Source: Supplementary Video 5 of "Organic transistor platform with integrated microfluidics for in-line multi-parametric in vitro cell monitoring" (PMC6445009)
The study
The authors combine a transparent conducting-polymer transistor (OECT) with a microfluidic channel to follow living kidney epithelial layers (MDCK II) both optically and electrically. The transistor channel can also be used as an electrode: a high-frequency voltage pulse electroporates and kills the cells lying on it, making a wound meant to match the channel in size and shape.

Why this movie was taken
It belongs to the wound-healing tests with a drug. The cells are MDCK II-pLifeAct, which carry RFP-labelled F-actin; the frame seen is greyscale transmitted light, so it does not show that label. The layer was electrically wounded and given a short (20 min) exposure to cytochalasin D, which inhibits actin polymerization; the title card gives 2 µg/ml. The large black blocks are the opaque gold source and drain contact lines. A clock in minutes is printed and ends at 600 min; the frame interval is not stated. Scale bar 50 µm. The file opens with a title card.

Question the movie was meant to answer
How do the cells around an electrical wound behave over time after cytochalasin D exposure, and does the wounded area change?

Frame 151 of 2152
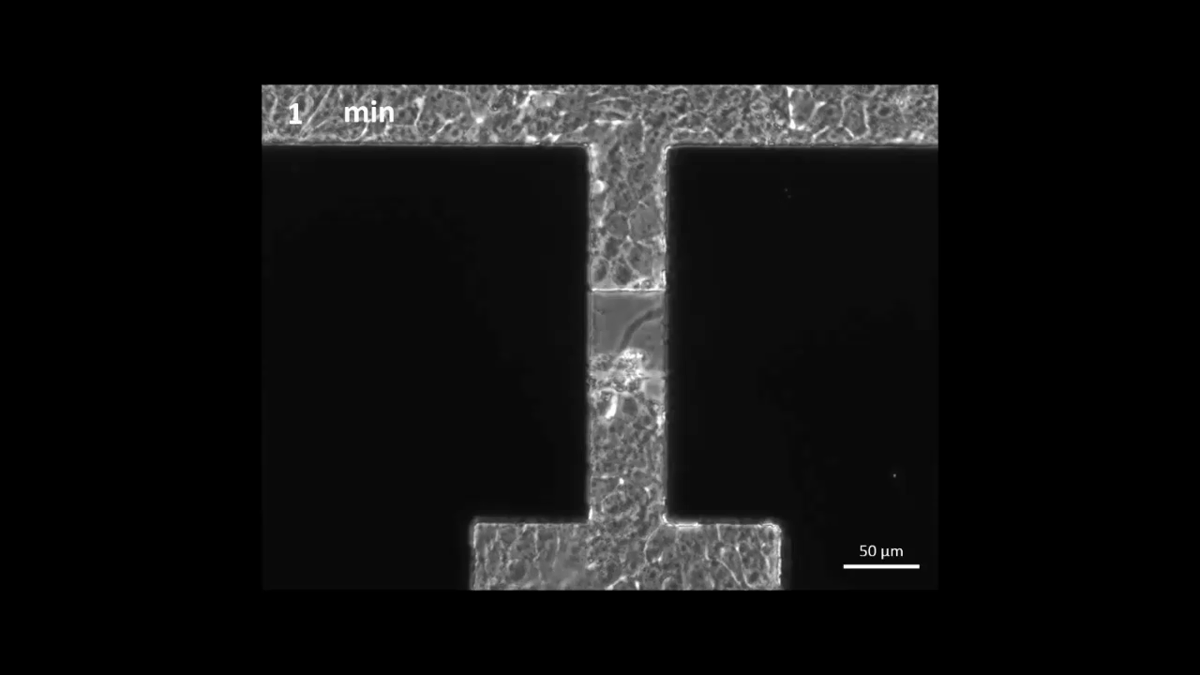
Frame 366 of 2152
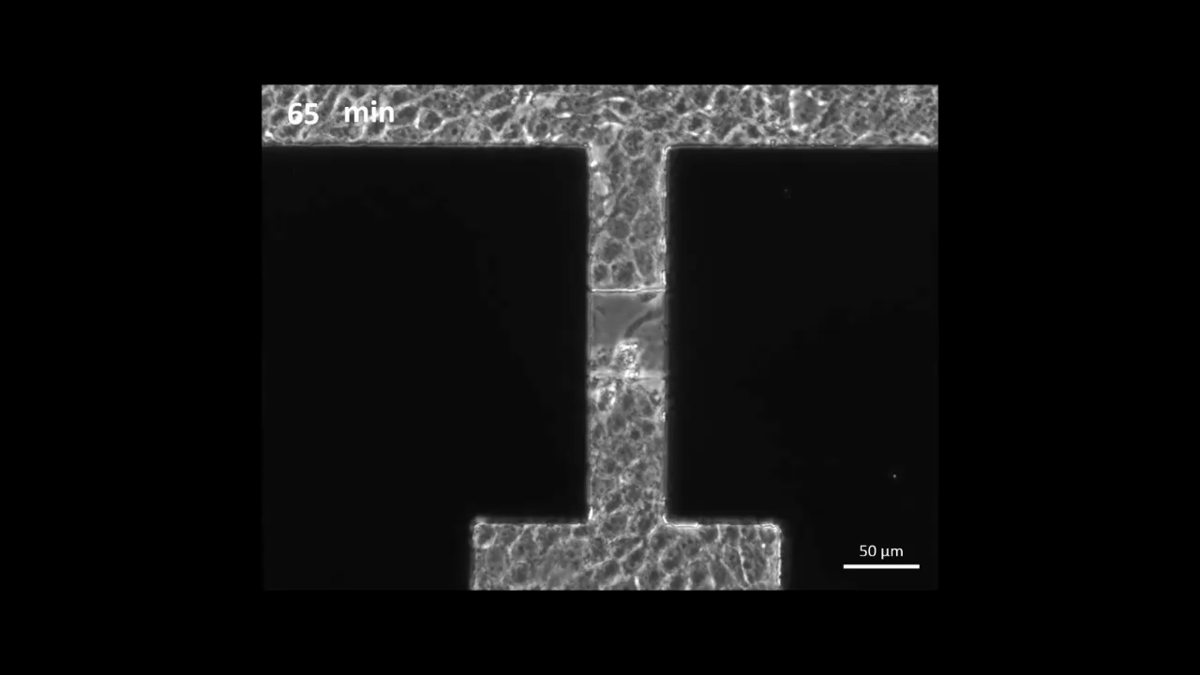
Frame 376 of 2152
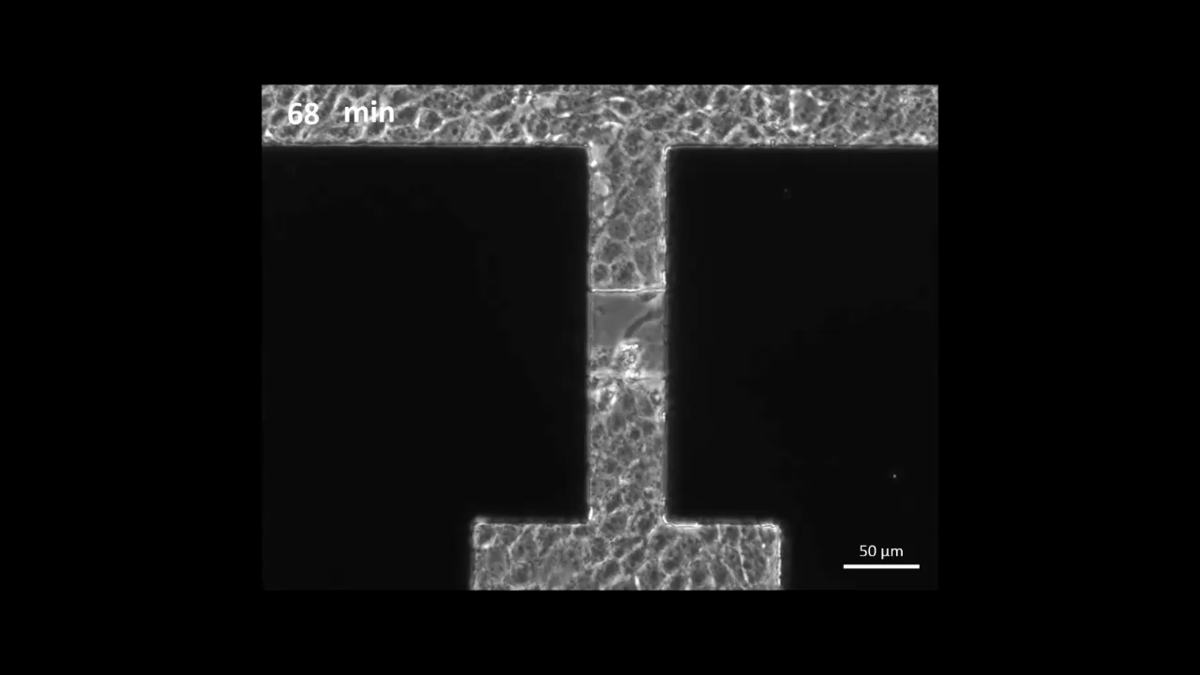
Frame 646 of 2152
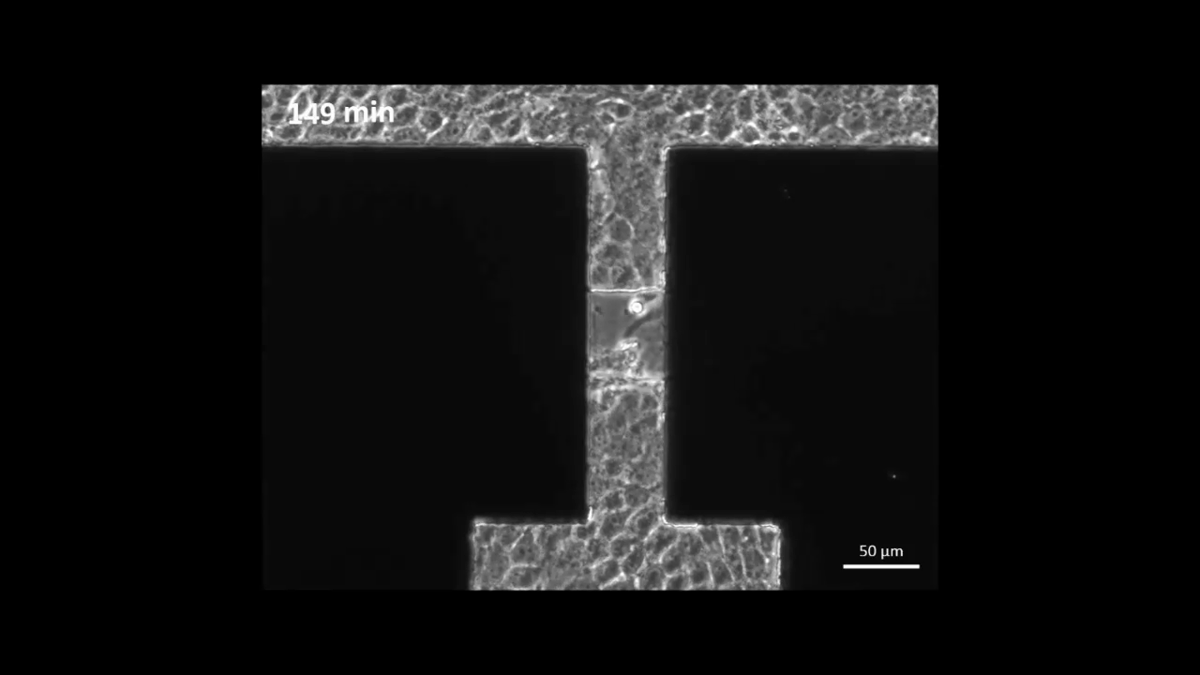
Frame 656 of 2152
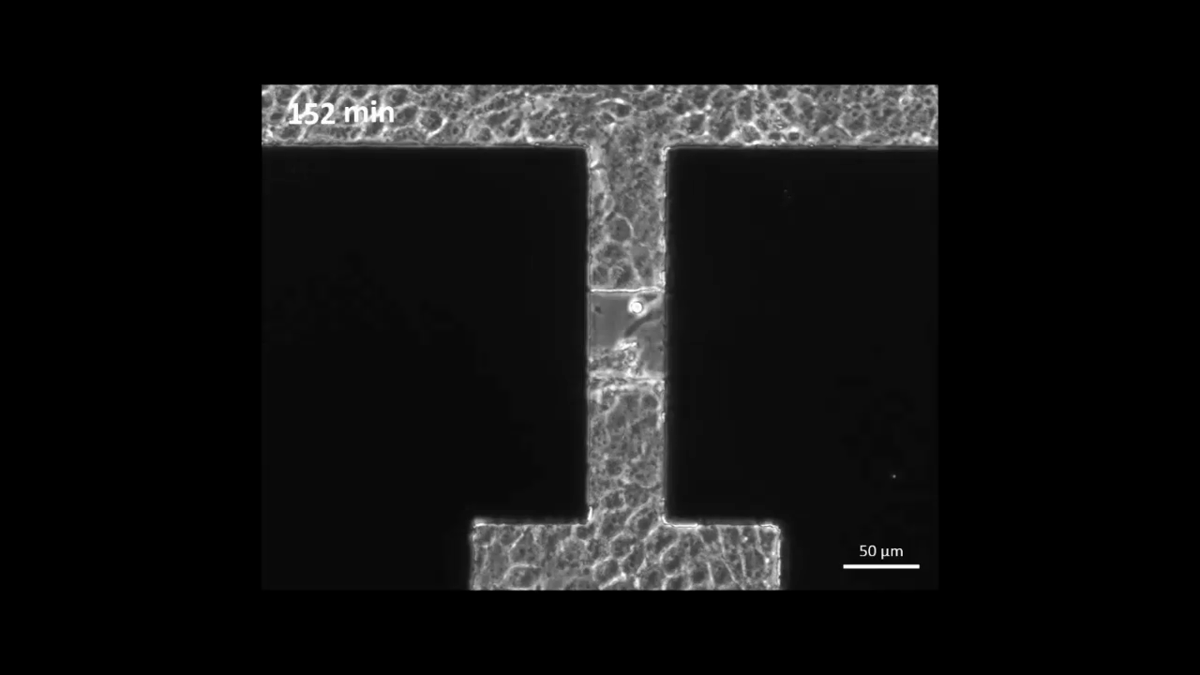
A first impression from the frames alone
A 20 min cytochalasin D exposure is followed by ten hours without closure, although the sheet stays joined and keeps remodelling. Seen: the bare polymer has nearly the same length at 1 and 600 min, while contacts behind both borders keep shifting. Established: cytochalasin D is usually reversible after washout, and undrugged MDCK borders crawl in within hours. Inference: junctional and cortical activity recovers while protrusion or traction onto the polymer does not. The block far outlasts the exposure. Drug retained in the polymer or microfluidic material is one untested explanation; lasting pulse damage to the border cells is another.

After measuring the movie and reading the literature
Brief actin-drug exposure, wound open ten hours
In one filmed wound given a short dose of an actin-blocking drug, the neighbouring kidney cells stay joined and shift by a few micrometres but do not cover the bare electrode for ten hours, which the authors already report, adding that the wound was healed at 24 hours.

The tests needed to say that the drug caused the stall, namely matched vehicle wounds, a check for leftover drug and actin imaging at the border, are not in these files. What follows separates what is seen from that untested cause.

Seen: in the one drugged wound filmed, the bare polymer is not covered in ten hours. Above the debris of killed cells it measures 37-38 µm at 13 min and 35-43 µm at 588 min in two usable lanes, shortening by a few µm early and lengthening later. Debris hides the living lower edge. New material in the strip is mainly rounded bodies that land there.

The joined sheet still moves. In a grid of overlapping patches with drift removed, 5 of 6 reliable patches above the wound and 5 of 7 below end more than 1.5 µm nearer to it, at most 6.5 µm; 14 of 27 patches failed the tracking check. Retraction after an early advance occurs in only 2 of 7 lower patches, beside the border. An earlier 10 µm figure from one patch did not hold up and is withdrawn. By eye, a small patch steps over the upper line and stalls, and a pocket outside the lower line fills. Movement was therefore limited, not abolished.

Both undrugged wounds, 2 of 2, are covered within hours: Video 2 by the 225 min frame, Video 3 nearly by 135 min, apart from a dark streak that was there from the start and stays. These are other devices, viewed by fluorescence, so the contrast is suggestive.

The likeliest cause is a long but reversible loss of migrating fronts after cytochalasin D, at about 60%. Incomplete removal is the main rival: washout is described for the barrier test, not for the wound. Retention in PDMS is unlikely because the channel is tape and PMMA. Lasting pulse damage is less likely because the authors report healing at 24 h.

That junctions recover before migration is an inference. Resistance rose from about 22% to 64% within an hour of fresh medium, but in an unwounded layer (Fig 5a).

The paper already states the result: no healing front for over 10 h, and a completely healed wound only at 24 h. Neither Fig 4, Fig 5 nor the supplement text plots it. The nearest outside paper opened, PMC6527382, shows the drug slowing gap closure under continued exposure. What is left is a few µm of sheet motion behind one stalled edge. Interest is low.

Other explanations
1. Drug not fully removed (about 20% as main cause). For: 20 min exposure is stated but washout is described only for the barrier assay; Video 5's title lacks 'in µfluidics', used for Video 3, so perfusion is uncertain. Against: healed at 24 h. Retention in PDMS is not supported: the channel is adhesive tape, PMMA and parylene with silicone ports. Retention in PEDOT:PSS is untested.

2. Pulse damage to border cells or altered polymer/debris (about 15%). For: both borders stop at the polymer lines; debris persists. Against: 2 of 2 undrugged pulsed wounds are covered; healed at 24 h. Pulse settings for this wound are not separately stated in what I read.

3. Pinning at the polymer edge step without drug effect (about 4%). For: the upper border coincides with the line. Against: cells cross such lines in 2 of 2 undrugged movies.

4. Drift, splice or display artefact (about 1%). Against: static references and changing frames.

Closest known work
PMC6445009 (source, opened): same experiment and conclusion, plus 24 h healing. Left as new: only the few-µm sheet motion, measured in one wound.

PMC6527382 (opened in passages): cytochalasin D, 0.3 µM over 48 h, inhibits A549 gap closure; same drug and effect, but continued low dose and other cells. Nearest opened outside the source.

PMC5703899 (opened in passages): after 72 h of an actin stabiliser, later compound-free migration through pores was halved but scratch closure was not affected; different drug, and it does not show a lasting block of wound closure.

PMC3053312, PMC6315451, PMC5240851 (search openings only, not opened): MDCK crawling closure; electrical wounding of endothelium; drug absorption by PDMS.

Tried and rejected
Whole-strip texture fraction: confounded by debris, landed bodies, dark fibre and title fade.
Cumulative optical flow: drifts in a static region.
Single-patch tracking: 10.2 µm value withdrawn after the grid test. Its injected-shift control used an integer-pixel peak (-3.3 gave -3).
Right-hand lane: search floor, discarded.
General sheet retraction: not supported, 2 of 7 lower and 0 of 6 upper patches.
PDMS retention: no PDMS channel.
Permanent pulse damage as sole cause: against the reported 24 h healing.
Six searches found no study of brief cytochalasin D then MDCK wound closure, besides one on PDMS; absence is not proven.

